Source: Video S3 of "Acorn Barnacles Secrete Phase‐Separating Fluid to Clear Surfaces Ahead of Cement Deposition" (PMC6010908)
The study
The authors settle larvae of the acorn barnacle Amphibalanus amphitrite on glass-bottomed dishes, rear them in artificial seawater, and image the underside of living animals through the glass by confocal microscopy. Several fluorescent probes stay in the water throughout, so chemistries at the interface can be followed during growth and moulting.

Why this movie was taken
It is one of the time-lapse records of the basal growth zone. Barnacle #1, an untreated adult 6 weeks after metamorphosis. Blue: DAPI, nucleic acid (cuticle and ducts also autofluoresce in this channel). Green: Bodipy 493/503, neutral lipid. Orange: Alexa Fluor 647 NHS, primary amide probe used to show protein. Magenta: Alexa Fluor 555 hydrazide, aldehydes and ketones (reactive carbonyls). Single panel, 100× oil objective, field 127.28 × 127.28 µm, one frame every 15 min for 16 h. No clock or labels; the height above the glass is not stated.

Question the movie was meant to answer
How do labelled lipid, protein and carbonyl-bearing materials at the barnacle's base and on the nearby surface change in position and signal over time?

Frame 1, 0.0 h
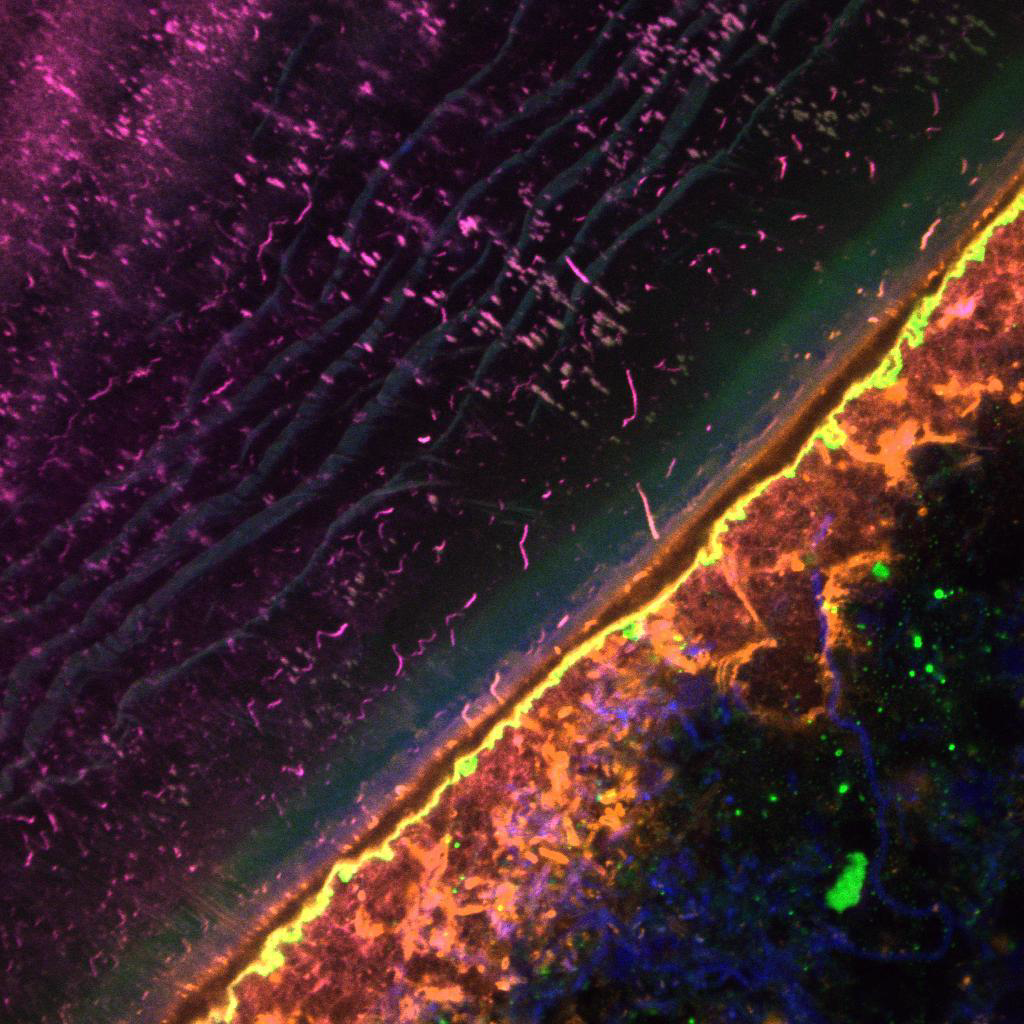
An acorn barnacle widens its base by adding material at the rim: epithelium expands beneath new cuticle, calcified plate grows outward, and protein cement bonds each new strip to the surface. In seawater that surface usually already carries a microbial film, which could block contact. The probes let us ask what the growing rim releases, and what happens to lipid, protein and carbonyl-bearing material there.

The barnacle most likely occupies the upper-left half, where autofluorescent folds or ridges, probably cuticular, run roughly parallel to the margin. Short, wavy hydrazide-positive bodies lie among them; they could be trapped microbes, debris or cement structures, and shape alone cannot decide. At the rim, a dimmer protein-labelled strip is bordered outside by a scalloped band a few micrometres wide, where Bodipy and the protein probe overlap. Neutral lipid is therefore concentrated at the very front, with small lobes bulging outward, as a secreted fluid might.

Beyond it lies a mat labelled for protein and, in part, carbonyls, containing rod-like bodies. Farther out, DAPI-positive filaments and patches suggest a biofilm, with scattered lipid droplets and one larger deposit. The lipid front is thus already established, but one frame cannot show whether it is advancing, or whether the mat is secreted, displaced or resident material.

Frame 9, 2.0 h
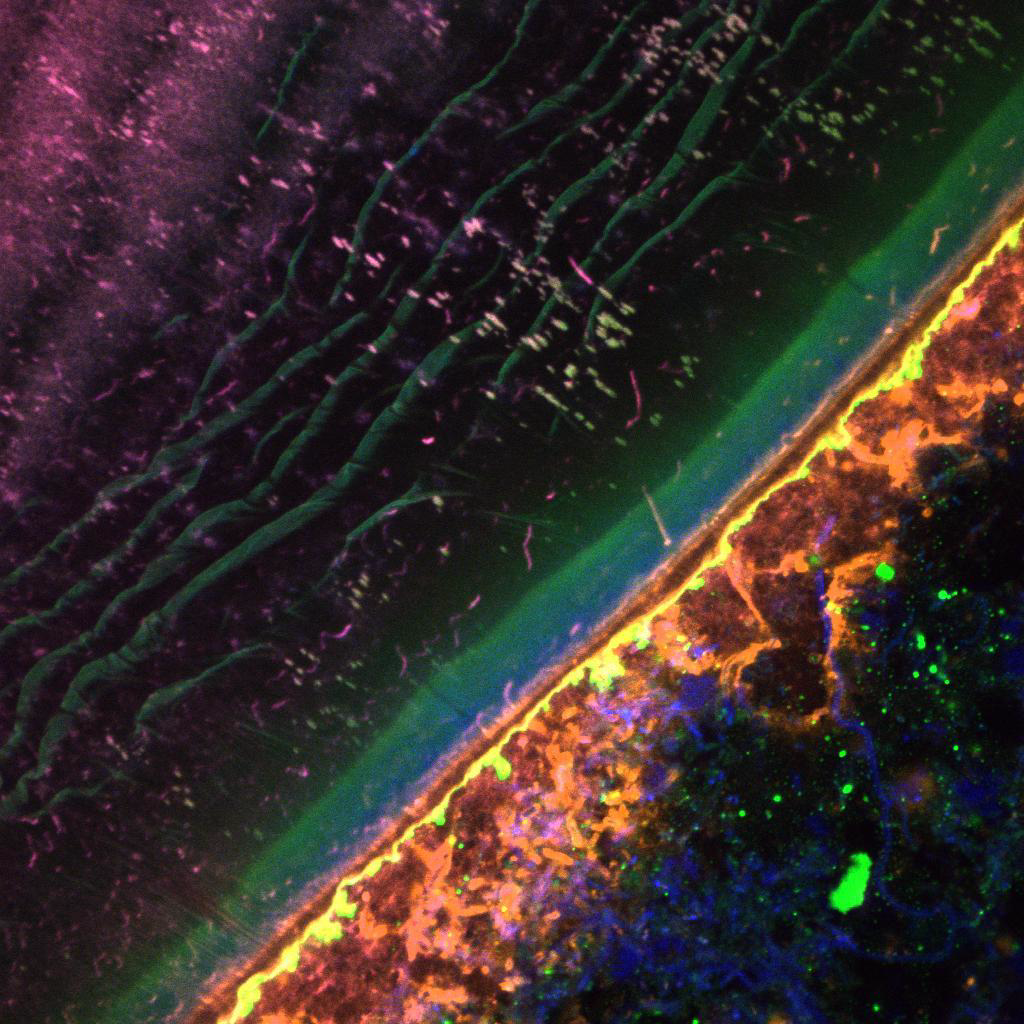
The barnacle's rim edges outward by only about 1 µm in two hours, nearly all of it in the first hour, and then stalls. The Bodipy-rich front stays with it, while mat features barely move, so the mat near the rim is not simply being pushed ahead. Lobes along the front still change outline, and new ones bulge onto the mat even while the rim is almost still. This fits a deformable lipid-rich material held at the leading edge, supplied or squeezed out unevenly, although these frames do not show its source.

Behind the rim, a broad band in the Bodipy and DAPI channels becomes clearer, possibly thin cuticle or underlying tissue where the base is being extended. The wavy hydrazide-positive bodies fade mostly within the first 15 minutes, while the ridges and this band strengthen. Such an abrupt, widespread switch suggests a small focus change, perhaps with bleaching, so it cannot be read as carbonyl loss or new lipid synthesis. The outer biofilm and large lipid deposit stay essentially in place.

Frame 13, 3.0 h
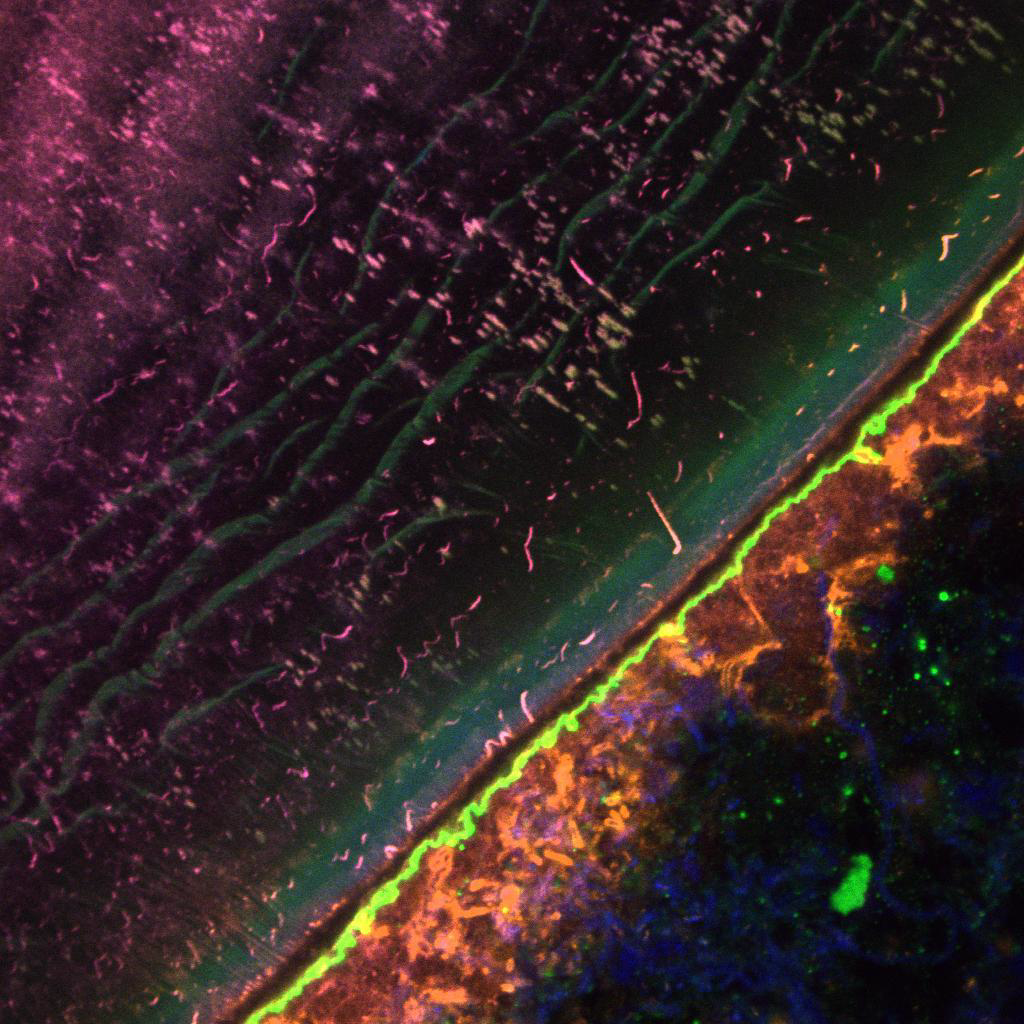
The rim restarts after its stall: from about 2.3 h the lipid front gains roughly 3 µm in an hour, against about 1 µm over the previous two. The Bodipy-rich band first widens as its lobes spread, then narrows into a more continuous wavy line as its inner edge catches up, which suggests lipid spreads ahead of the advancing rim. The mat beyond stays put and is overrun; little comparable protein signal persists behind the front, where a dark strip opens. The mat may be lifted, dissolved or simply shielded from probe there. In this species a hydrophobic, oxidant-rich fluid beyond the rim is reported to clear microorganisms [PMC11293433], which makes lifting plausible, but no oxidant is labelled here.

Curled hydrazide-positive bodies become distinct along the rim's inner side, then barely move as the margin pulls away, so they are probably attached residues or microbes. Farther back, the ridges begin to slide outward past similar stationary bodies as the rim restarts, by about 2–3 µm, implying cuticle or tissue sliding over a fixed base. The sharpening of those bodies while the Bodipy/DAPI band fades probably includes a return of focus toward the glass.

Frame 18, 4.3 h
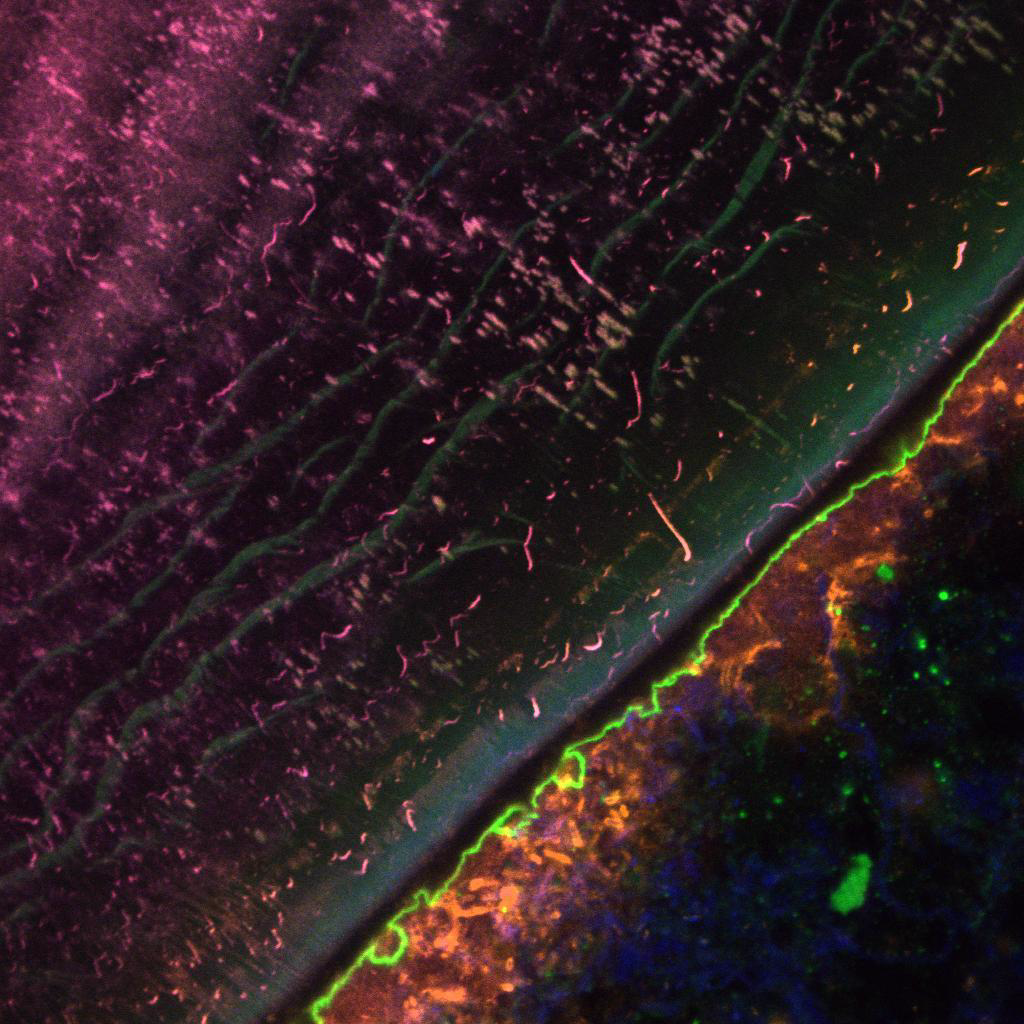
The rim keeps advancing, and its lipid front is thinning and yielding to the surface ahead. The front gains about 4–5 µm in 1.3 h, similar to or slightly faster than before, while the Bodipy band shrinks from a lobed strip to a line about 1 µm wide or less. It becomes angular, then loops around protein-rich clumps, as a fluid edge would if the mat locally pinned it. Thinning may mean supply lags behind spreading, but a slight focus change could contribute.

Mat clumps and filaments disappear as the front crosses them, and the dark strip behind widens to about 4 µm while the mat ahead stays sharp. Shielding from fresh probe, suggested earlier, is now less likely, since NHS label already bound should persist; detachment, dissolution or quenching fits better.

The ridges also move outward past almost stationary hydrazide-positive bodies, but not all equally: those nearer the rim travel about 4–5 µm and those farther back about 3–4 µm. The barnacle's tissue or cuticle therefore seems to slide and stretch toward the rim rather than move as one rigid sheet. Fine hydrazide-positive threads now appear along the dark strip's inner edge, possibly residue left behind.

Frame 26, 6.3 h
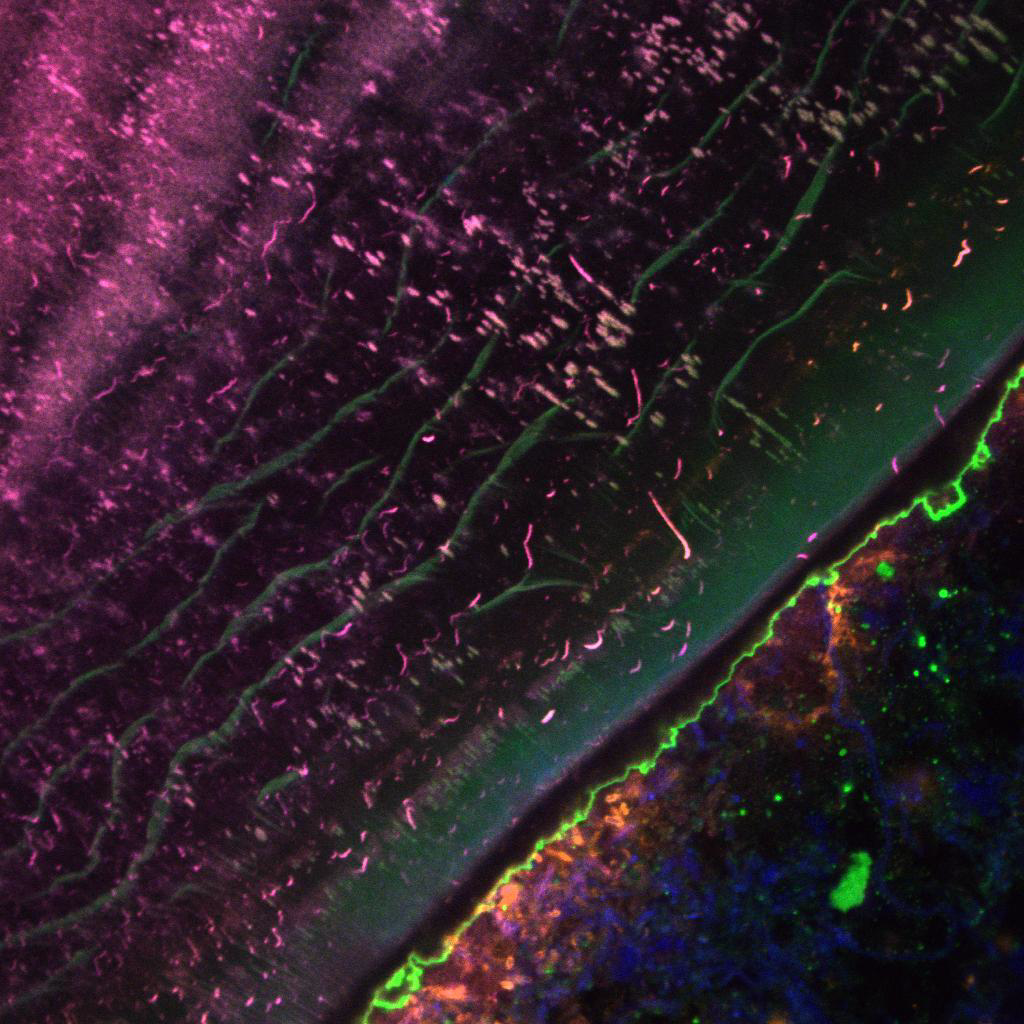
The rim keeps expanding, at a similar or slightly slower pace: the lipid front gains roughly 5–6 µm in two hours. The thinning noted earlier now looks like one phase of repeated reshaping, because the Bodipy line crumples and thickens around 5.1–5.6 h, then smooths again in the middle of the margin. Where it meets a DAPI-positive filament, it breaks into specks before re-forming, as an immiscible lipid film might on a rough biofilm.

The front overruns the arc-shaped protein clump and much of the remaining mat without pushing it forward. Small hydrazide-positive bodies emerge in place at the dark strip's inner edge; these may be mat remnants, perhaps oxidised microbes.

Behind them, the Bodipy/DAPI band roughly doubles in width. Its streaked rear edge stays almost still while its outer edge follows the rim, suggesting new base laid down there, although focus may contribute. The ridges nearer the rim advance about 6–7 µm, slightly more than the front, but those farther back only about 4–5 µm, so the gaps between them widen. This strengthens the view that the basal sheet is being stretched toward the rim. Cuticle under this species has been reported to stretch in this way as the base expands [PMC11293433].

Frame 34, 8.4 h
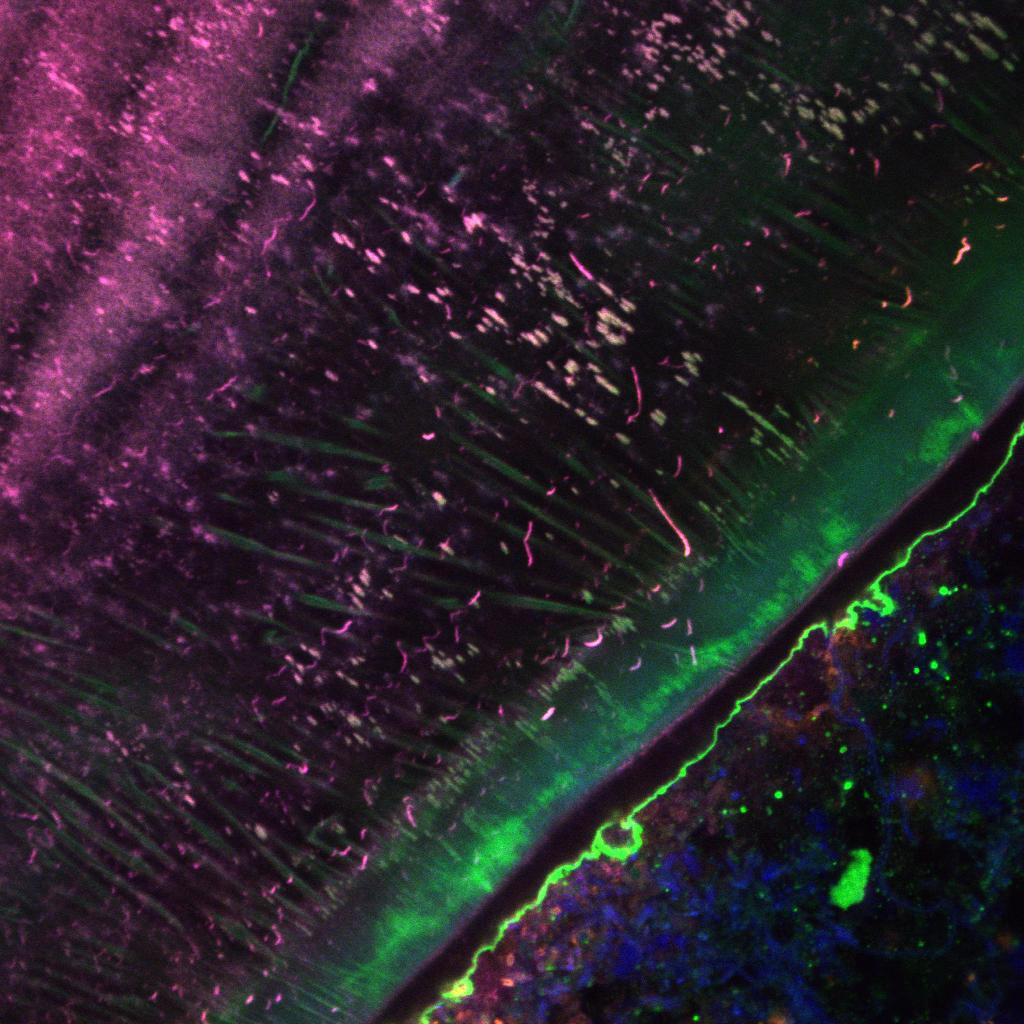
The barnacle's basal sheet abruptly changes its folding. The ridges parallel to the margin fade from about 7.1 h but can still be followed at 7.9 h; one frame later, at 8.1 h, streaks running toward the rim have replaced them across the older base. Stretching may have continued until the cross-folds gave way to tension wrinkles. The 15-minute switch also fits old cuticle letting go, or a new layer reaching the glass: in this species stretched basal cuticle is reported to degrade partly while new cuticle forms above it during a moult [PMC11293433]. Stationary hydrazide-positive bodies stay sharp, and a companion recording of this field at another focal height gains similar streaks in the same frame, so focus alone is unlikely.

Meanwhile, Bodipy-rich patches appear in the band behind the dark strip from about 6.6–6.9 h, then brighten and spread along the margin. Lipid may be accumulating there, perhaps for release, but no transfer to the front is visible.

The front gains only about 3–5 µm in two hours, crumpling at the DAPI-positive filament and closing a small ring around mat material. Protein signal also dims ahead of contact while nearby lipid droplets stay bright; bleaching or label loss could explain this.

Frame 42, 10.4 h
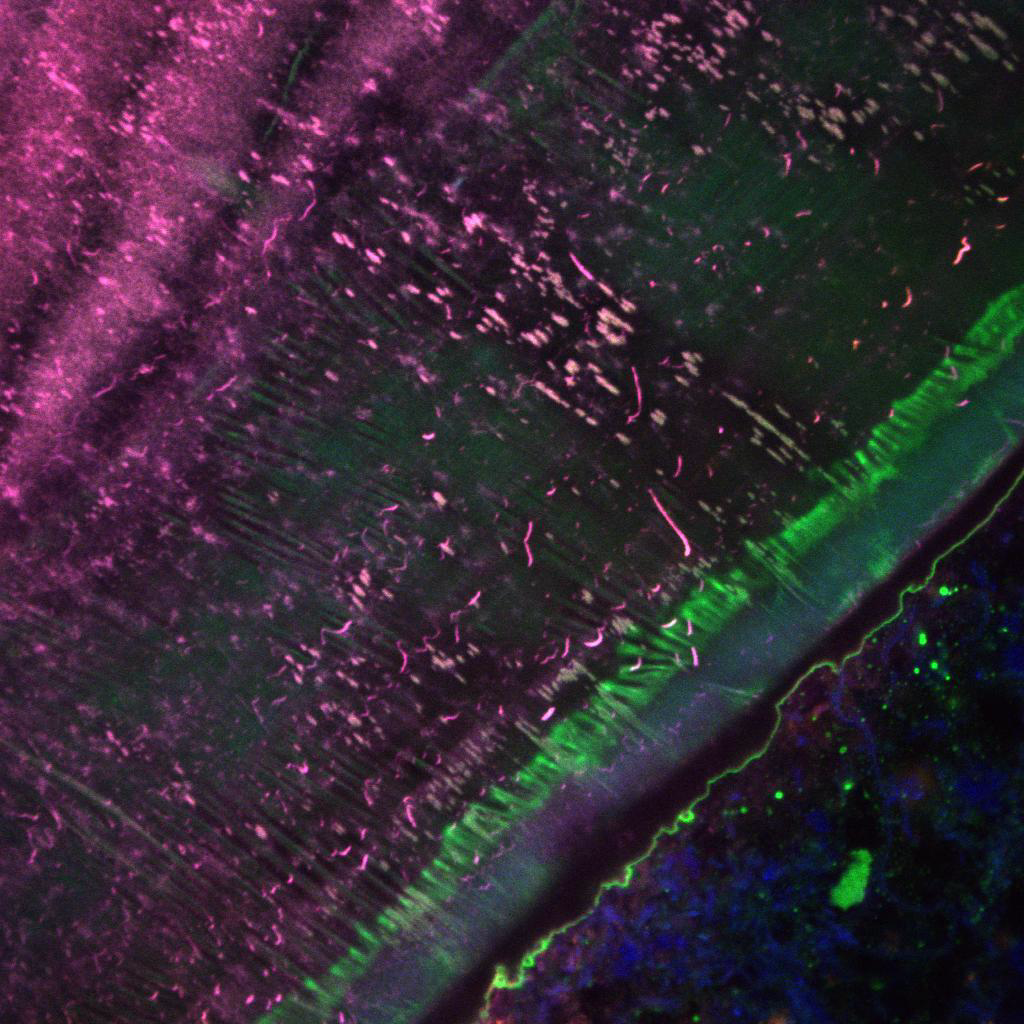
The rim keeps creeping outward, about 3–5 µm in two hours, while neutral lipid behind it is redistributed. The Bodipy-rich patches beside the dark strip fade, and a separate pleated lipid band builds from about 8.6–9.1 h along the growth band's nearly stationary rear edge, brightest by 10.2–10.4 h. The patches could have emptied inward, or two layers may be changing independently. My suggestion that they might be loading for release is weakened: as they fade, the front thins rather than thickens, while the large outer lipid deposit ends about as bright as before.

The new pleats run toward the rim, and the longer streaks behind become finer and fainter. Lipid-rich tissue or cuticle is probably gathering into folds there, perhaps as the next base layer forms.

The front overruns the mat-enclosing ring by 9.1 h and lags at the DAPI-positive filament, consistent with local pinning. Fine hydrazide-positive threads emerge within the growth band, on ground already crossed, supporting residue left beneath the animal.

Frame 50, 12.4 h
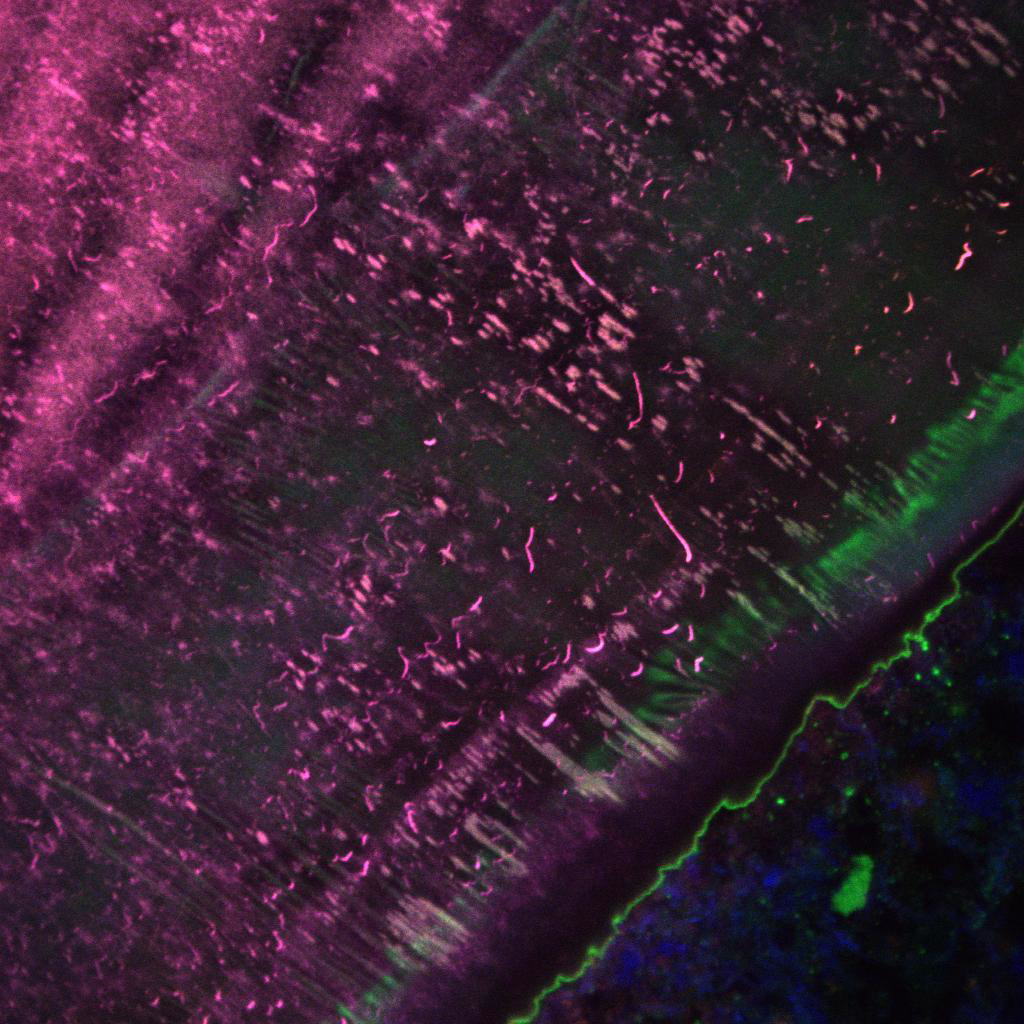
The near-glass part of the rear growth band is being rebuilt while the rim slows, gaining about 2–4 µm in two hours. From 11.7 h to 12.4 h, Bodipy/DAPI signal fades along one half of the band and mostly persists along the other. In a companion recording of the same field at another focal height the Bodipy-rich layer remains, so lipid-rich tissue has probably drawn away from this plane, not been used up. Pale streaks labelled in several channels emerge among the pleats from 10.7–11.2 h and extend toward the rim, and a diffuse hydrazide haze remains where the layer fades. The streaks resemble those on older ground, so this may be new cuticle or cement settling onto the surface. Hydrazide signal is rising across the older base as well, so the haze need not be local release.

The front gathers into beads and closed loops by 11.2 h, then becomes a largely continuous line, no brighter overall than at 10.4 h, still lagging at the DAPI-positive filament. It reaches several lipid droplets, some of which may merge with it. No lipid transfer from the rear band is visible.

Farther back, a scalloped line strong for DAPI and Bodipy becomes clearer. Unlike the earlier ridges it does not slide with the sheet, and in the companion recording it joins a branched tube, so it is probably a circumferential duct, newly formed or newly visible. It is not evidence of slackening.

